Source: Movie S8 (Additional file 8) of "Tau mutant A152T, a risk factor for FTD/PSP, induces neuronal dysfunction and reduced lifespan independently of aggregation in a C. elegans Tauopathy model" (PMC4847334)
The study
The authors express full-length human tau (2N4R), wild-type or with the A152T mutation, in all neurons of C. elegans, and examine locomotion, neuron shape and the distribution and transport of neuronal cargoes.

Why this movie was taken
It belongs to a set of four comparing mitochondrial traffic in non-transgenic, low and high wild-type tau, and low-expressing A152T tau worms; this one is the low-expressing A152T line (no genotype label in the frames). GFP with a mitochondrial localization signal labels mitochondria in mechanosensory (touch) neurons (greyscale, bright = GFP). Single panel, epifluorescence, 63x, live adult anaesthetised with levamisole. The cell body is out of view to the left. White and pink arrows are author overlays. Methods: 3 frames per s for 2.5 min; shown at 10x speed. Scale bar 5 µm. Adult age (day 1 or 3) and neurite region (proximal or middle) are not stated for this movie.

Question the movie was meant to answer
Do labelled mitochondria move along the neuronal process in this genotype, and if so in which direction, how far and how often?

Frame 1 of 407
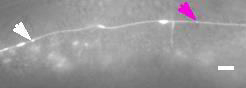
A touch neuron's long, thin process runs through this worm, carrying mitochondria that supply ATP and buffer calcium far from the cell body. From other work, its axonal microtubules lie mostly plus-end-out, so kinesin-1 carries mitochondria away from the soma and dynein brings them back; at any moment most are docked, and only a few, mostly small ones, travel (PMC8260276). Tau binds these same tracks. The movie asks whether mitochondria still move in a neuron expressing low levels of A152T tau, which could hinder motors on the microtubules or act through other changes in the neuron.

The process is continuous here, without obvious breaks, and gives off a thin side branch, possibly the collateral toward its synapses. Mitochondria are sparse and unevenly spaced: two elongated ones lie close together nearest the soma, and two others sit roughly 20 µm apart farther out, the last about 3 µm before the branch. This could be a favoured docking site, though one example cannot show that. A much smaller punctum at the white arrow, just distal to an elongated mitochondrion, is probably a small mitochondrion and a candidate mover. The pink arrow points to a second, fainter punctum about 7 µm beyond the branch, partly hidden by the overlay and perhaps another small mitochondrion. In a companion clip white marks anterograde and pink retrograde movers, so the same may be meant here. The dim signal along the shaft may be unimported GFP; blurred spots outside are probably gut autofluorescence. Motility cannot be judged yet.

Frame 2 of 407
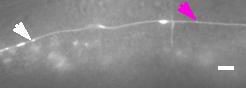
The mitochondria hold their places over this interval of about a third of a second. The elongated ones near the soma, the one midway and the one just before the branch all keep their spacing, as expected if they are docked. An interval this short is a weak test, though. In touch neurons under levamisole, moving mitochondria average about 0.3 µm per second outward and 0.4 µm per second inward (PMC8260276), so even an active one would advance only about 0.1 µm here. Times in these notes take three frames of the clip per second; the clip shows each exposure for two or three frames, so real intervals could be shorter and speeds higher by up to about 2.4-fold.

The small mitochondrion at the white arrow may lie slightly farther from the soma, but the difference is near the limit of what can be resolved, so anterograde movement is only a possibility. The mitochondrion nearest the soma looks more beaded, which one frame cannot distinguish from a focus change, so it is not evidence of fission. The faint punctum beyond the branch also shows no movement that can be resolved. Whether A152T tau affects transport remains open.

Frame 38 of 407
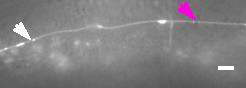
The small mitochondrion at the white arrow shuttles in both directions, while its larger neighbours stay docked. Measured against the elongated mitochondrion beside it, it first moves outward by about 0.5 µm within 4 s, then slips back toward the soma by about 1.3 µm over some 5 s. It then returns outward by a little over 1 µm in about 3 s, its quickest stretch reaching roughly 0.5 µm/s, and ends a few tenths of a micrometre farther from the soma than it began. A shared body shift cannot explain this change in spacing, although the arrow tip partly obscures the inner turning point. Kinesin-1 and dynein probably alternate on this organelle, or it is moving on a loose tether. Frame 2's hint of anterograde travel was real but short and has not become a sustained run.

The faint punctum beyond the branch edges perhaps half a micrometre closer to the branch, though the overlay makes this tentative. The mitochondrion before the branch and the branch itself shift together slightly, so the neurite drifted. A small bright spot now at the distal edge may therefore have drifted into view rather than been transported. At least one mitochondrion is mobile locally, but without the other genotypes this says nothing about A152T tau's effect.

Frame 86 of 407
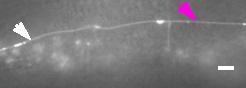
The small mitochondrion at the white arrow now makes a clear run toward the soma. It holds its place for about 4 s, then covers roughly 2.4 µm in about 4 s, its fastest stretch near 0.7 µm/s. It backs outward by about 0.5 µm, then creeps in again by about 1 µm over the next 4 s and settles just short of the elongated mitochondrion. Its gap to that docked neighbour closes from about 4.5 to 2 µm, so neurite drift cannot explain it. This is fast enough for motor transport, probably by dynein, and the small rebound suggests an opposing kinesin or an elastic link. The final stop could reflect docking, motor detachment or crowding; the two mitochondria remain distinct, so fusion is not shown.

Beyond the branch, the faint punctum by the pink arrow also shifts somaward by about 1 µm more than the branch does. It is probably a second, dim mitochondrion creeping retrogradely, though the overlay makes this less certain. The mitochondrion nearest the soma makes a small step somaward that partly reverses, within the range of a loosely held organelle. The other large mitochondria stay docked, and the distal-edge spot follows the drift. Retrograde transport therefore still occurs in this neuron.

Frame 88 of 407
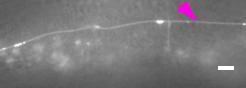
The small mitochondrion stays paused beside its docked neighbour. Its centre remains about 2 µm from the elongated mitochondrion's over these two-thirds of a second, whereas at its earlier run speed it would have moved roughly 0.5 µm. A narrow dimmer gap still separates the two, so the frames show neither fusion nor a renewed run. The pause fits an organelle whose motors are disengaged or opposed, or one held by an anchor, but the movie cannot tell these apart.

The white arrow is now gone, and the stretch of axon its tip had covered is continuous and holds no other distinct mitochondrion. This supports reading the earlier run as one organelle relocating toward the soma. The elongated mitochondrion looks slightly more beaded, but that is within focus and image-sharpness variation and is not evidence of fission. The other mitochondria, including the faint candidate beyond the branch, also keep their places.

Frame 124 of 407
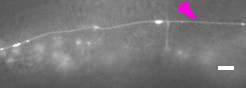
The small mitochondrion leaves its docked neighbour and reverses away from the soma, so its earlier stop was a pause rather than stable docking or fusion. Measured from the elongated mitochondrion, it moves out from about 2 to 2.6 µm within 4 s, hesitates, advances to nearly 4 µm by about 10 s, then slips back slightly. Its fastest stretch, roughly 0.4 µm/s, is slower than its retrograde run. Kinesin-1 probably dominates here, with pauses and a small reversal suggesting opposing dynein or a loose tether. It recovers most of the ground it lost, so this is bidirectional movement with little net transport.

The mitochondrion nearest the soma also shifts somaward by about 0.7 µm, then partly returns, though the field edge clips it. The faint candidate beyond the branch creeps perhaps 1 µm closer to the branch, but the overlay leaves this tentative. The other large mitochondria stay docked, following only the shared drift.

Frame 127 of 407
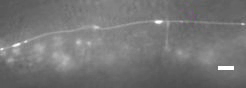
The small mitochondrion keeps moving back toward the soma, so its recent outward excursion was another short bout of bidirectional movement rather than the start of an anterograde run. It closes from about 3.5 to 2.9 µm from its docked, elongated neighbour. The neighbour does not move, so this is the organelle's own displacement, continuing the slight slip back already under way. The step falls between two successive exposures, which fits roughly 0.7 µm/s, similar to the peak of its earlier retrograde run, but a single step cannot fix a speed. Dynein regaining control would fit, although recoil of an elastic tether could also produce so short a step.

With the pink arrow gone, a faint punctum remains on the axon about 4 µm beyond the branch. This strengthens the case that it is a real, small or dim mitochondrion rather than an overlay artefact. Its apparent somaward shift of about 0.3 µm is too small to count, given the overlay's removal. The large mitochondria remain docked.

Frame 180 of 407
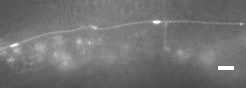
The small mitochondrion completes its return toward the soma and joins its docked, elongated neighbour. It touches the neighbour's distal end about 3 s in and is no longer separate by 5 s. The joint body is at first a few tenths of a micrometre longer than the neighbour was; late in the interval its distal end draws in, and it is back to about the neighbour's original length of roughly 2.5 µm. Fusion by mitofusin and OPA1 homologues (FZO-1, EAT-3) is plausible, but a small mitochondrion sliding alongside the larger one would look the same at this resolution. No punctum is seen emerging on the somaward side, so passing through seems less likely.

Beyond the branch, the faint punctum holds about 4 µm away for some 12 s, then closes to little more than 1 µm within 6 s. At roughly 0.4-0.5 µm/s, this movement relative to the branch clearly makes it a second retrograde mover, probably dynein-driven, and bears out its earlier slow approach. The mitochondrion nearest the soma leaves view, reappears and leaves again, shifting beyond the drift. The larger docked mitochondria stay put, so transport here remains selective and intermittent.

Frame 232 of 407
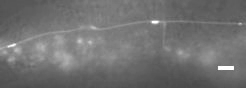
The second, faint mitochondrion completes its somaward run: from little more than 1 µm away it reaches the branch point within about 2-3 s and merges with the signal there. It is not seen again on the axon beyond the branch. It may have stopped at the branch, gone on to the docked mitochondrion just before it, or left focus; nothing shows it entering the collateral.

The small mitochondrion stays with its elongated neighbour for the full 17 s or so: nothing separates on either side, so the meeting now outlasts the earlier pause. The joint body is hardly longer than the neighbour was, and it looks slightly beaded at the end. Fusion and close tethering therefore both remain possible, and the beading is within focus variation.

That body holds its position for about 12 s, then shifts roughly 0.3-0.4 µm toward the soma, mostly within 3 s, while the mitochondrion before the branch moves much less. A brief tug by dynein on a loosely anchored mitochondrion could do this, as could local stretching of the neurite; it is too short to count as a run. The other large mitochondria follow the shared drift of about 0.4-0.5 µm. Transport is mostly quiet after the second mover's arrival, consistent with intermittent motility.

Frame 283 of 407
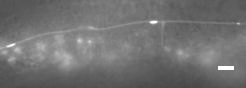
Mitochondrial traffic is quiet for these 17 s, with no clear run in either direction. The mitochondrion before the branch and the spot at the distal edge keep their spacing to within about 0.1 µm while both shift somaward by roughly 0.5 µm. The gut spots beneath barely move, so the neurite is probably sliding relative to the gut, perhaps through slight residual body movement; this is not transport along its microtubules. The mitochondrion midway moves marginally more and fades, but that stretch of axon is softly focused, so I do not count it as motility.

The joint body lags behind this slide over the first 9 s or so, so its distance from the mitochondrion before the branch shrinks by about 0.2 µm, undoing most of its recent somaward step. Such a return favours elastic stretch of the neurite or a springy anchor over a lasting move by dynein. The small mitochondrion has now stayed with its elongated neighbour for about 45 s, far longer than its earlier pause. This favours fusion or stable anchoring, without deciding between them.

No punctum reappears beyond the branch or along the collateral, so the second mover's fate after reaching the branch remains unknown.

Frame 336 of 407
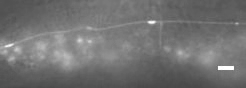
Mitochondrial transport stays quiet for another 18 s or so: no mitochondrion makes a run, and none appears beyond the branch or in the collateral. The joint body, the mitochondrion before the branch and the distal-edge spot all creep about 0.4-0.6 µm somaward, and the branch, which is part of the neuron itself, moves with them. The gut spots stay put, so the axon and its collateral are still sliding together over the gut. At roughly 0.03 µm/s, this gradual shift is also far slower than the earlier runs. It probably reflects residual body movement or slow relaxation under levamisole.

The small mitochondrion has now stayed with its elongated neighbour for just over a minute, further favouring fusion or firm anchoring, though neither is resolved. The midway mitochondrion, still soft and dim, also keeps its place within the drift. Earlier motility shows that transport is possible here, so this lull fits intermittent movement; on its own it does not show a tau-induced block.

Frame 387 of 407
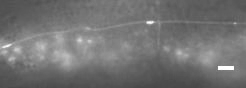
Mitochondrial transport stays quiet for another 17 s: no mitochondrion makes a run, and none emerges beyond the branch or along the collateral. The midway mitochondrion, the one before the branch, the branch itself and the distal-edge spot all shift about 0.5 µm toward the soma while most gut spots barely move, so the axon is still sliding slowly over the gut.

The joint body moves slightly more, perhaps 0.2-0.3 µm beyond this shared drift, gradually rather than in a step. Uneven stretching of the neurite or slow creep of a loosely anchored organelle could explain it; it is too small and slow to call a motor-driven run.

The small mitochondrion has now stayed with its elongated neighbour for about 80 s, consistent with fusion or lasting tethering. Its early motility followed by a long rest shows that A152T tau does not abolish transport here, but how often mitochondria move can only be judged against the other genotypes.

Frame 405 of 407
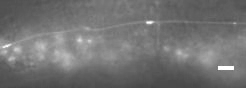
No mitochondrion makes a run over these last 6 s, so the neuron ends the recording with its visible mitochondria at rest. The joint body, the midway mitochondrion, the one before the branch and the distal-edge spot hold their places to within about 0.2 µm. That small shift is about what the axon's slow slide over the gut, still near 0.02-0.03 µm/s, would give in so short a time. The joint body's slight extra creep does not continue, so there is still no sign of a motor-driven run. Nothing emerges beyond the branch or along the collateral.

The small mitochondrion has now stayed with its elongated neighbour for almost 90 s, so fusion or lasting tethering remain the likeliest readings.

Across the movie, this low-expressing A152T neuron showed one bidirectional mover that ended closer to the soma, and one fainter retrograde mover that reached the branch point; the large mitochondria stayed essentially docked. Motors can therefore still move mitochondria here, in short bouts. Whether A152T tau makes such bouts rarer or shorter needs the matched genotypes and many more axons.

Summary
Touch neurons keep most axonal mitochondria docked to supply local ATP and calcium buffering, while motors move a few along microtubules. Here four bright mitochondria, and a fifth that drifted into view distally, stayed essentially docked throughout, about 135 s at three frames of the clip per second. The clip holds only about 170 separate exposures, so its true length could be as short as a minute.

One small mitochondrion shuttled over about 1.3 µm in the first 12 s, then ran about 2.4 µm somaward (by 20 s), rebounded briefly and paused beside a docked neighbour. It moved out again by 39 s, turned back and joined that neighbour by 47 s. It did not visibly separate again. Alternating kinesin-1 and dynein probably drove it.

A fainter punctum, first about 7 µm beyond the branch, crept somaward, paused about 4 µm away, then ran to the branch point by about 62 s and was lost in its signal. No clear run followed.

The whole neurite meanwhile slid about 4.5 µm over the gut. The joint body's spacing from the mitochondrion before the branch changed by only about 0.4 µm overall, and its one quick step mostly reversed, so its small late shifts deserve little weight.

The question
Partly answered. Labelled mitochondria do move in this neuron. One mover travelled both ways in bouts of about 0.5-2.4 µm, at roughly 0.3-0.7 µm/s, ending about 2.5-3 µm closer to the soma (frames 1, 38, 86, 124, 127 and 180). A second, fainter one travelled about 7 µm somaward, its final run at about 0.4 µm/s (frames 86, 127, 180 and 232). No sustained anterograde run was seen, although a companion clip's legend uses white arrows for anterograde movers. All clear bouts ended by about 65 s; frames 232-405 show none.

Two movers in one axon cannot give a reliable frequency, and exits from view and dim organelles could hide others. Movers in the companion non-transgenic and low wild-type tau clips travelled some 15 µm or more, but single clips cannot show that A152T tau shortens runs.

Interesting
1. The small mitochondrion repeatedly approached one neighbour, then stayed for almost 90 s, and the joint body was no longer, within error, than the neighbour alone. This could be fusion, tethering or overlap. I am sure of the lasting association, not its nature. In levamisole-treated L4 touch neurons, about 40-47% of scored events between moving and bleached stationary mitochondria contributed to recovery of the stationary one (PMC8260276), so exchange is plausible. Photoactivating matrix GFP in one partner would show content mixing; fzo-1 or eat-3 mutants should block fusion.

2. Its fastest somaward run (about 0.7 µm/s) outpaced most of its outward moves (about 0.4-0.5 µm/s), and both movers ended closer to the soma. This need not involve tau: touch-neuron mitochondria under levamisole already average 0.40 µm/s retrograde and 0.29 µm/s anterograde without it (PMC8260276), and on isolated organelles tau can inhibit long dynein runs more than kinesin ones (PMC11130734). Confidence in any tau effect is low. Kymographs across all genotypes, with motor or adaptor mutants, would test it.

3. A large mitochondrion stayed docked about 3 µm before the branch, and the second mover was lost on reaching the branch point. Branch points may capture mitochondria, perhaps through local calcium or cytoskeletal anchors. The docking and the arrival are clear, but a branch preference is only a guess. Mapping mitochondria relative to branches in many axons, and imaging the branch at higher resolution with a calcium sensor, would test it.

